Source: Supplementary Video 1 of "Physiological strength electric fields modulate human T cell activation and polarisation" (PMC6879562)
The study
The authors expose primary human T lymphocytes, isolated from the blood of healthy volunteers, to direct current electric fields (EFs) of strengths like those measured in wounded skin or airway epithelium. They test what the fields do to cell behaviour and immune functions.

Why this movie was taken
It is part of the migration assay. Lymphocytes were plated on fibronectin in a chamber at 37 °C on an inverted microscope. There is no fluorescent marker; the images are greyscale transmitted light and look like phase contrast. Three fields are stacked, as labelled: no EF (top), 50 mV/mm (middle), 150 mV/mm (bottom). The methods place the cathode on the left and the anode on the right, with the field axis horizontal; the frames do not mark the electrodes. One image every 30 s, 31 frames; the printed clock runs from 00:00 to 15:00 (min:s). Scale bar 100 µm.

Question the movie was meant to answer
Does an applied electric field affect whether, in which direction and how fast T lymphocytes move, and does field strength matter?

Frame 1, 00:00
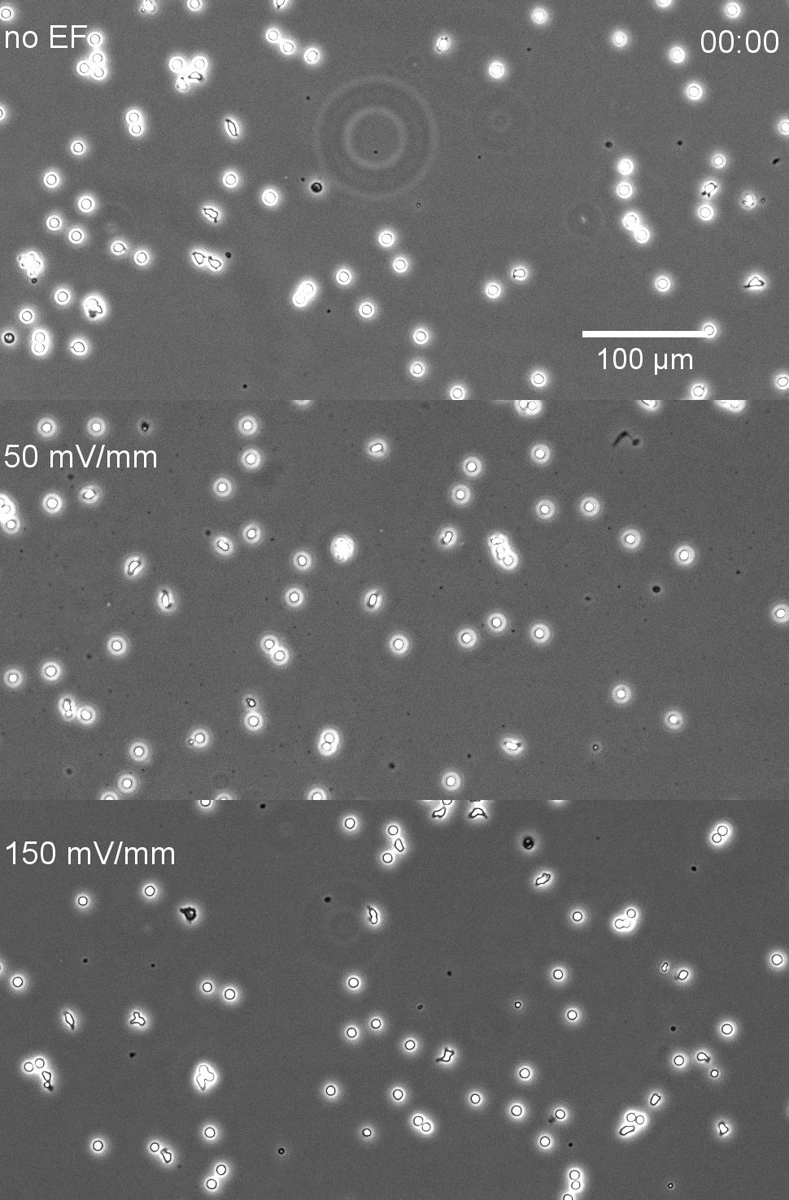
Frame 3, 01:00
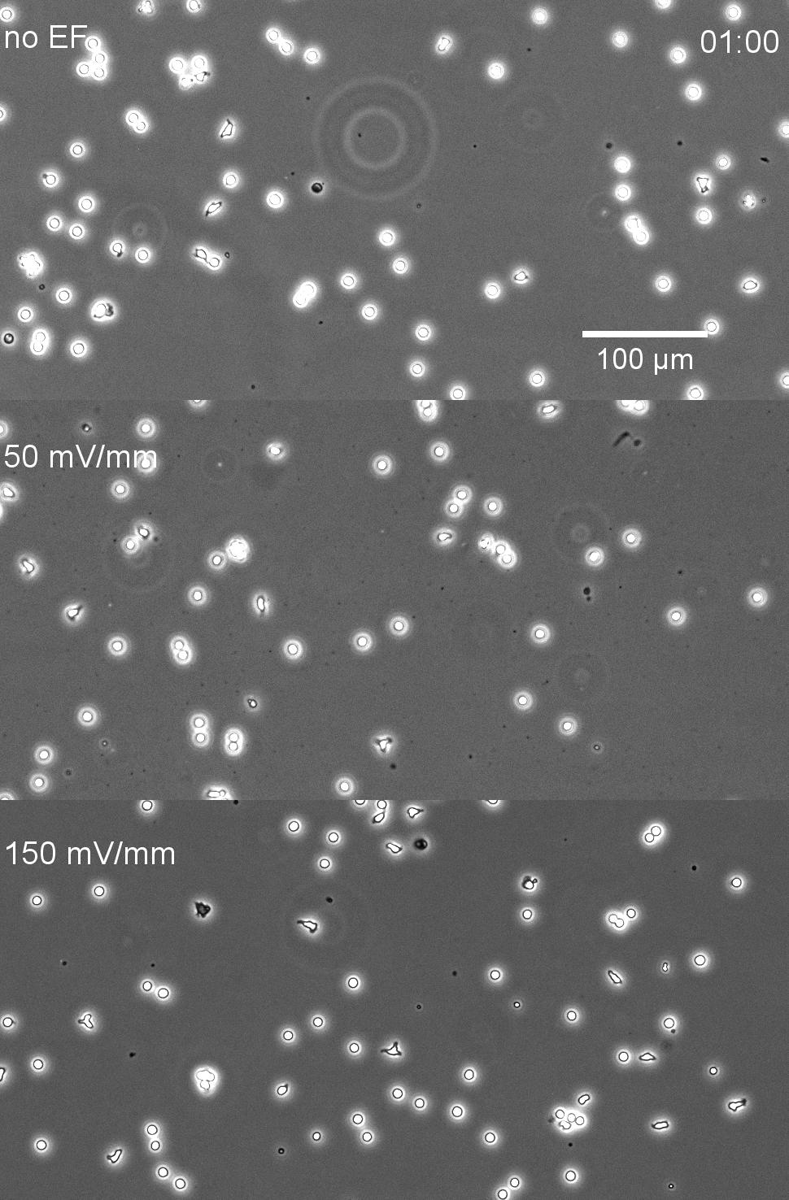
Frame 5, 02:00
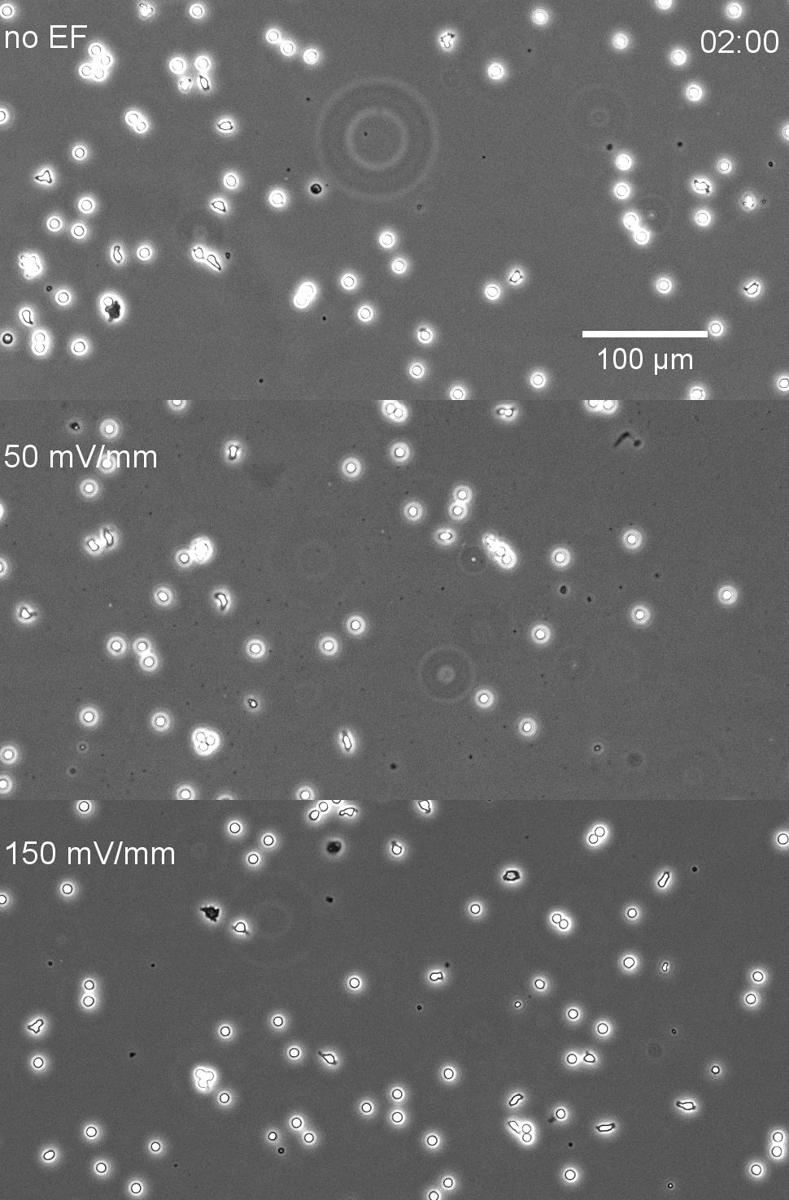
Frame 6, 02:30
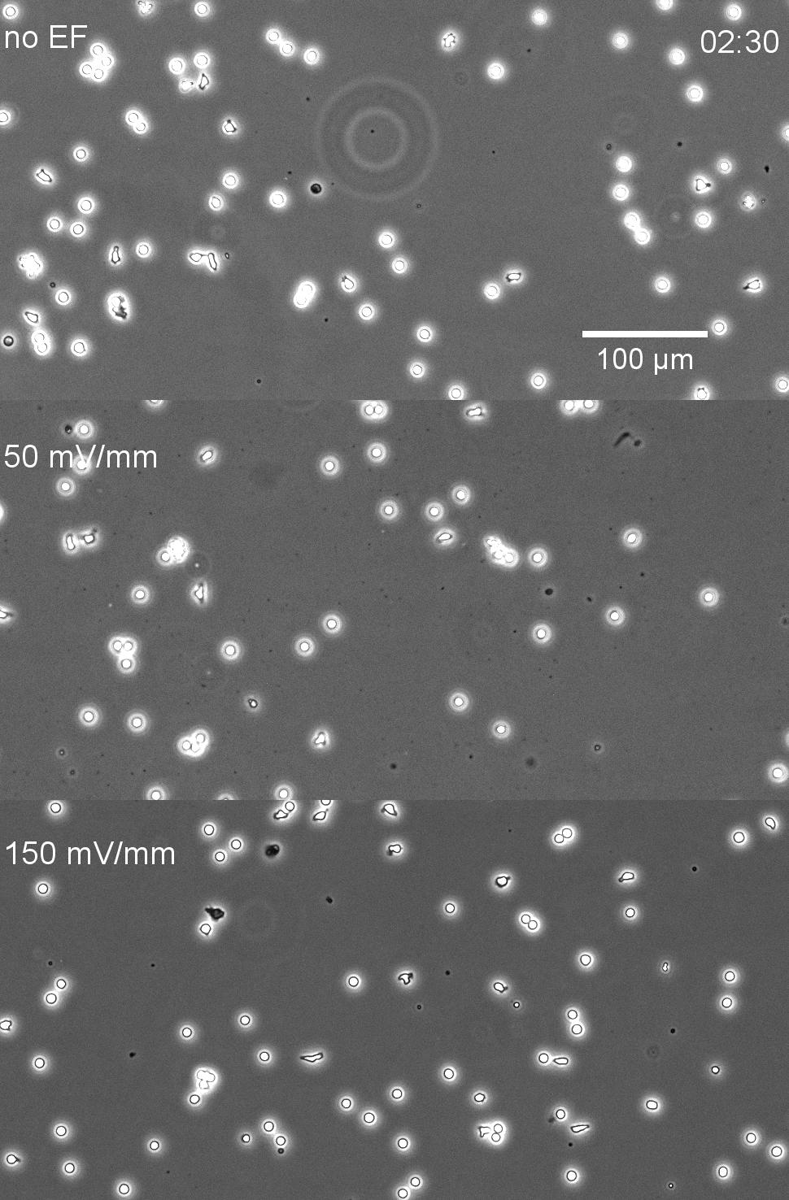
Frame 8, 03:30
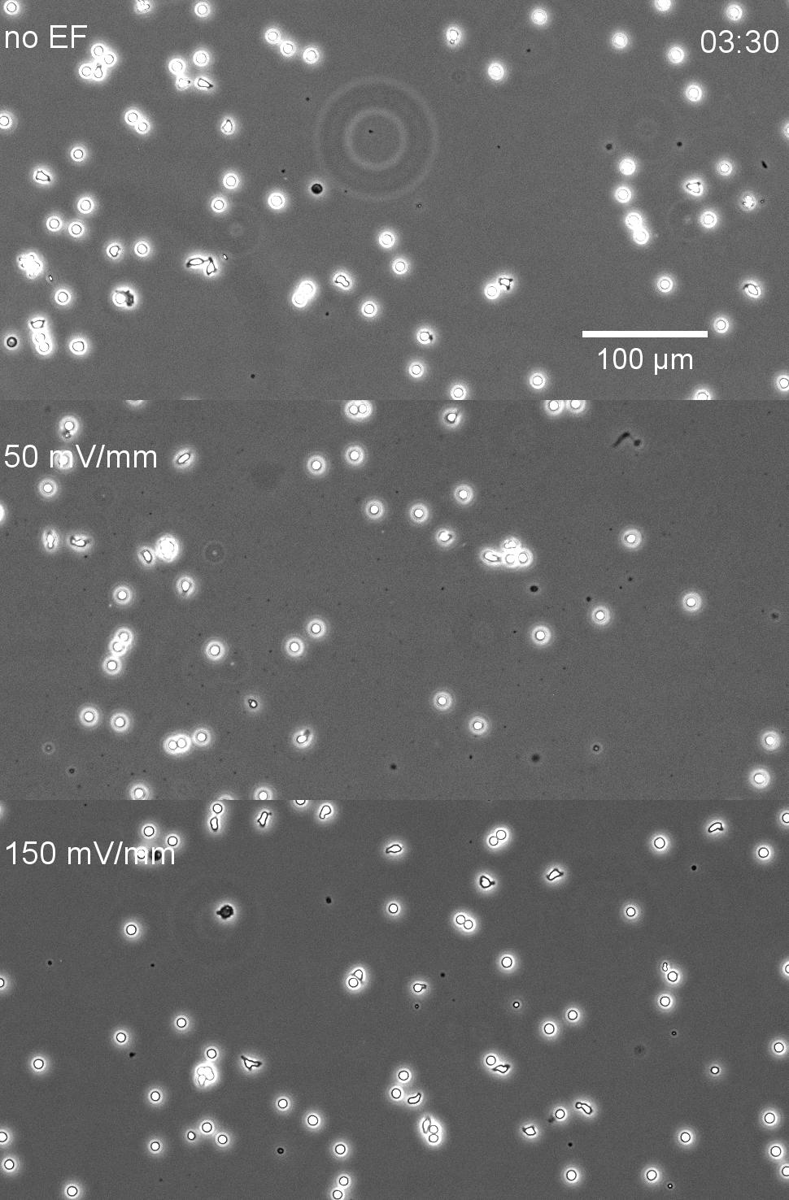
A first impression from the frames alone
One spread cell crawls almost straight against the drift for about 10 min, then turns. Seen: this cell gains about 80 µm toward the anode side by frames 21-22 with only a few micrometres of sideways deviation, at about 8 µm/min, while loose neighbours pass the other way. After 10:30 it turns across the field and then gives back some ground toward the cathode side. The ragged no-field cell takes a more bent path, first along and then across the field axis. Established: freely crawling T cells usually turn often, and flow can orient leukocytes upstream on some integrin ligands. Inference: its front may have been locked by flow, by the field (anodal), or by an internal persistence programme that ended. It is a single cell and may be a monocyte.

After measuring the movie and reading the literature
One immune cell crawls straight against the stream
In a strong electric field where most cells are swept one way, one spread cell crawled about 80 µm the other way in a nearly straight line for 10 minutes and then turned; the paper's own track plot contains a track that matches this cell, and nothing in the movie can show what steered it.

What cannot be tested comes first. This is one cell in one movie with no polarity reversal, no matched flow and no stain, so its cause and identity are open.

What is seen is firm. In the 150 mV/mm field a dark, ragged, spread cell gains 80.8 µm toward the anode side in frames 1-21, with straightness 0.94 and net speed 8.1 µm/min. Loose cells pass the other way at a median of 49 µm/min (62 tracks). From about frame 22 it turns across the axis for 18 µm and then gives back 16 µm. A fixed speck moves by 0.4 µm, so the stage is steady. The tail changes sides after the turn, so the cell is crawling. A bump at frame 13 did not turn it, and the later contacts came after the turn began.

Is the run unusual? On matched 10-minute windows, 0 of 13 no-field movers reached 0.93; the straightest made 0.81 over 52 µm and the longest 73 µm at 0.78. Only those two were comparably fast. In the field panels I could identify three adherent crawlers. Two ran straight toward the anode: this cell, and one at 50 mV/mm (80 µm, 0.93). The third, ragged and in the same 150 mV/mm panel, went cathodal, across, anodal and across again in straight pieces. So no cue held every such cell, yet chance persistence alone is not comfortable either. The count of two in three is biased, because crawlers heading for the cathode are easily taken for drifting cells. I put intrinsic persistence at about 45%, a field bias at 30% and flow guidance at 15%. Flow guidance is lowest because the known behaviour needs ICAM-1 and was measured at 100 s^-1, while this plate carried fibronectin and the drift implies far lower shear (inference). A contaminant within the 2% allowed by the CD2 selection is possible.

The source paper already plots this. In Fig 1a at 150 mV/mm one of two anodal tracks reaches about +80 µm, curls up and ends near (+59, +21.5); mine peaks at +82 and ends at (+62.7, +21.7). The looping black track matches the second ragged cell. The text says that some cells reverse direction and uses this against electro-osmosis. That argument appears to lean on rare adherent crawlers that move several times more slowly than the streaming majority (inference). The finding is real, already plotted, and of modest interest. Polarity reversal and matched flow, scoring adherent crawlers only and with CD3/CD14 staining, would decide it.

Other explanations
1. Axis/anode bias from the field in firmly adherent cells: about 30%. For: 2 of 3 identified adherent crawlers in the field panels ran straight to the anode, 0 of 13 no-EF movers did so; a second red 150 mV/mm track in Fig 1a runs to about +105 µm without turning; mouse macrophages go anodal (PMC6456179). Against: 1 of 3 (B) went cathodal or across for 8 min at 11-13 µm/min; A turned back; crawlers heading for the cathode are easily lost among the drifters, especially at 50 mV/mm where tracks at -4 to -12 µm/min and straightness about 0.9 are common, so the count of 2 of 3 is biased toward the anode.
2. Upstream guidance by flow: about 15%. For: same data, since flow and field share one axis. Against: known upstream crawling is LFA-1/ICAM-1 dependent, T cells on VCAM-1 go downstream, and the work used 100 s^-1; here the plate was fibronectin and a cell drifting about 0.8 µm/s near the wall suggests under 1 s^-1 (inference). B was not held.
3. Non-T contaminant (monocyte, dendritic cell): about 40% as to identity, compatible with any cause. For: dark, flat, ragged, rare. Against: CD2 selection, purity >= 98%. No stain in this assay.
4. Artefact (drift, mislink): under 3%; static debris does not move and the cell is clear in 31 of 31 frames.

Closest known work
Nearest: PMC6879562 (source; opened), which plots what is almost certainly this track and mentions reversing cells. Left as new: only the measured straightness and turn, and the remark that the exceptions are adherent crawlers.
PMC10651737 (opened, passages): review of upstream leukocyte migration. Same: crawling against flow. Differs: LFA-1/ICAM-1, no electric field.
PMC6527389 (opened, passages): CD4 T cells upstream on ICAM-1, downstream on VCAM-1 at 100 s^-1, reverting to random on HUVECs. Differs: population, strong shear.
PMC6456179 (opened, passages): macrophages to the anode at 4 V/cm. Differs: mouse macrophages, stronger field.
PMC7237209 (abstract only): T cells vary in speed and persistence in vivo.
Lin 2008 lymphocyte electrotaxis (PMC2572691): could not be opened.

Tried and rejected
In the first draft I set A's 30-s straightness (0.94) against no-EF values at 1-min steps (0.89, 0.91), which made them look closer than they are; the matched figures are 0.94 against at most 0.81. This counts against pure chance persistence, and its probability was lowered.
A first track of B locked onto a floating dark cell; redone backwards and checked by image strip. The no-EF ragged cell carries a round cell, so its centroid is noisy; hand-seeded it gives 0.67 over its best-net 10 min. Slow tracks on debris and label text were not counted as crawlers. The printed 1.09 for the 50 mV/mm cell is faulty and was discarded. That cell leaves a nearly stationary cluster at frames 10-12 and stops against a fixed round cell around frame 29, so the length of its run is cut by contact, not by a turn. A contact trigger for A's turn was rejected on timing.

